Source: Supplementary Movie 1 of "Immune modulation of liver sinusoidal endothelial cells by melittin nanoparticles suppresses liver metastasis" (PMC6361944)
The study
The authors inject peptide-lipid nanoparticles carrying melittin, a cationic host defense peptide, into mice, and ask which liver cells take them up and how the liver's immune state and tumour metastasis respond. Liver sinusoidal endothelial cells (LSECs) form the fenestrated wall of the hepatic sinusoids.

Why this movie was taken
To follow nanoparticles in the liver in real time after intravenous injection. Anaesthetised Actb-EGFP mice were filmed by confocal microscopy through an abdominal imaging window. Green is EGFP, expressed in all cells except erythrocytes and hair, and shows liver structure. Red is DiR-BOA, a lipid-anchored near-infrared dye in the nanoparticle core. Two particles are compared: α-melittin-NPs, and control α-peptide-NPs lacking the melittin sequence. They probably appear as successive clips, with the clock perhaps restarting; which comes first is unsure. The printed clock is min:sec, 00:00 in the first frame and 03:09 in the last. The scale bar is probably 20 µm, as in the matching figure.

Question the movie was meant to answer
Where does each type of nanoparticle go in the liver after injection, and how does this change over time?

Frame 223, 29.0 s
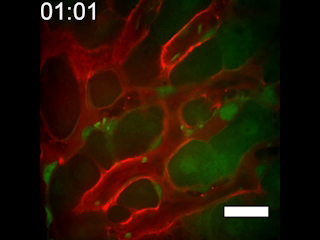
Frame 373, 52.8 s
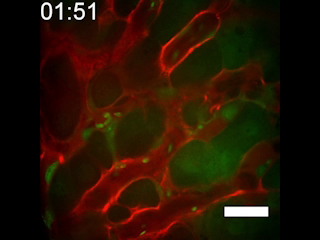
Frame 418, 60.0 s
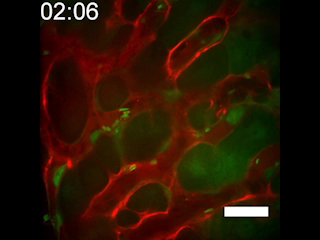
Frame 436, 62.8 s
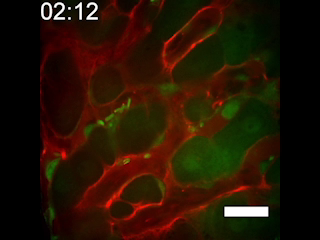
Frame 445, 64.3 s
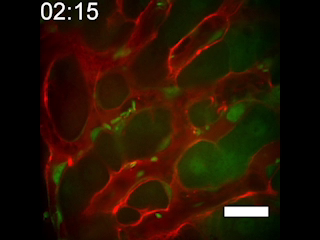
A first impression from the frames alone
Lasting platelet arrest begins within seconds of α-melittin-NP arrival, while blood still flows past. Seen: before dye, EGFP slivers change place in every frame. From about 00:44 a group stays beside the spindle-shaped cell, from 00:58 one stays on the wide sinusoid's wall, others join later, and the first group rearranges into a chain at 02:07 to 02:08. No comparable lasting cluster is resolved in the control. Inference: melittin on endothelium or on platelets may promote adhesion, which would matter for an immune-modulating therapy. Injection, light or surgery could also cause it, and the control is softer and in a wider vessel.

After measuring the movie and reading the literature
Platelet-like bodies stick soon after melittin particles arrive
In one mouse liver movie, platelet-sized bodies began sticking at three places within about 10 to 25 seconds of melittin nanoparticles arriving and then built up, but a short baseline and a single blurred control leave the cause untested.

What cannot be tested comes first. This file has no platelet label, no vehicle or dye-free injection, no sharp matched control and no measure of red-cell speed before dye. The cause is therefore open.

What is seen is solid but small: one field, three sites. The sinusoids carry many small EGFP slivers, about 2.5-3 by 1.5 µm, which fits platelets. Before dye, none of 52 detections at the left and lower sites was still in place one second later. Dye enters at about 00:30. Some 11 s later a sliver creeps along the wall beside the spindle-shaped cell and stops. A site on the right and one on the lower sinusoid's wall follow by about 26 s. All three grow. The chain of 02:06-02:12 includes new arrivals, not only rearrangement. Since arrivals are seen singly and sharpness is steady, focus drift does not explain these sites.

Comparing each 15 s block with the one before it gave no gain of stationary foci in the single pre-dye block, then 22 gains against 11 losses after dye, and none in 11 control blocks. Not all 22 need be platelets.

Some measurements count against a sharp link to the dye. Whole-field long tracks do not rise after it. Brief pauses occur earlier beside a round bright cell. Arrest goes on irregularly throughout. Three nucleations after a 30 s baseline are suggestive only.

'While blood still flows past' holds for the lower sinusoid. In the left branch, dark red-cell-shaped bodies linger just as the first slivers stop. Slow flow may be cause, consequence or a shared effect of the injection.

The control does not settle it. Its bodies keep moving, which argues against large bright clusters, but it is less than half as sharp, and added test slivers were mostly missed when dim or strongly blurred. It also lacks strong wall labelling, so dye-and-light injury is not excluded.

Fig. 1a pictures the clusters unmarked; no platelet passage was found in the text or supplements searched. The nearest paper opened shows that LL-37/CRAMP activates platelets and that CRAMP raises tethering in venules; a pore-forming toxin has been tied to liver platelet clusters. What is left as new is melittin particles, the sinusoid and onset within seconds. The decisive experiment is labelled platelets and red-cell speed under vehicle, α-peptide-NP and α-melittin-NP, with longer baselines and a dye-free arm.

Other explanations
1. Local slowing of flow. For: slow red-cell-shaped bodies in the branch where the first bodies stop, and packing in the upper right. Against: the lower wall site lies in a vessel with moving bodies. Pre-dye red-cell speed cannot be seen. About 0.3 as main cause; could itself follow from the particles.
2. Light plus dye injury. For: DiR on the wall under continuous imaging; lower site is strongly red. Against: the left cluster starts within about 15 s where red is modest. The control has the dye but little wall labelling, so cannot exclude it. About 0.15.
3. Ordinary platelet visits to wall cells, or window/surgery injury coinciding by chance. For: pre-dye pauses at the round bright cell, short baseline, later gains throughout. Against: lasting build-up at three sites. About 0.25.
4. Focus drift revealing fixed objects. For: drift up to about 14 px, a spindle-shaped process comes into view. Against: bodies arrive singly; sharpness flat at 0.042-0.054. Below 0.05 at the three sites, but plausible for other gains in a check.
5. Compression artefact: crosstalk of green bodies into red, does not create them. Below 0.02.

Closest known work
Nearest opened: PMC5906636: LL-37/CRAMP activate platelets; CRAMP-treated platelets tether more in venules. Same: cationic host defense peptide and platelets in vivo. Differs: cremaster venules or injured artery, not melittin, no nanoparticle; LL-37 alone did not aggregate platelets.
PMC7527534 (opened): review; platelets dock quickly on Kupffer cells in infection, staphylococcal α-toxin implicated in platelet nucleation and thrombosis in liver; attached platelets are docking sites for effector T cells. Differs: infection, Kupffer cells.
PMC2599752 (opened): injected quantum dots cause lung thrombosis in mice. Differs: organ, time of 1 h or later, particle.
PMC12937979 (opened): review of host defense peptides and hemostasis; passages read do not cover melittin.
PMC6273833 (abstract only): larger cationic dendrimers aggregate platelets in vitro. PMC1550823 (abstract only): platelets stick in septic rat sinusoids over hours.
Left as new: melittin particles, liver sinusoid wall, onset within seconds; nothing found on this, by a title-and-abstract search only.

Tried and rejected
Whole-field dwell tracks: no rise after dye; dominated by fixed cells and flicker. Circulating clumps: blobs of 40 px or more did not rise (0.61 to 0.18-0.46 per image), so no support for emboli. New-stationary counts of checks are zero before dye by construction; replaced by the equal-terms block test, whose pre-dye part is one block only. Pre-dye holding of 0.56 in the top capillary is probably the printed injection text. Red autocorrelation as a flow measure: uninformative, wall labelling is static. Control as a clean negative: rejected. Sharpness about 0.02 against 0.05; added slivers recovered 20/20 when sharp or moderately blurred and bright, 6/20 when dim, 7/20 when strongly blurred. Control link is 0-0.12 at threshold 25 and up to 0.22 at lower thresholds.

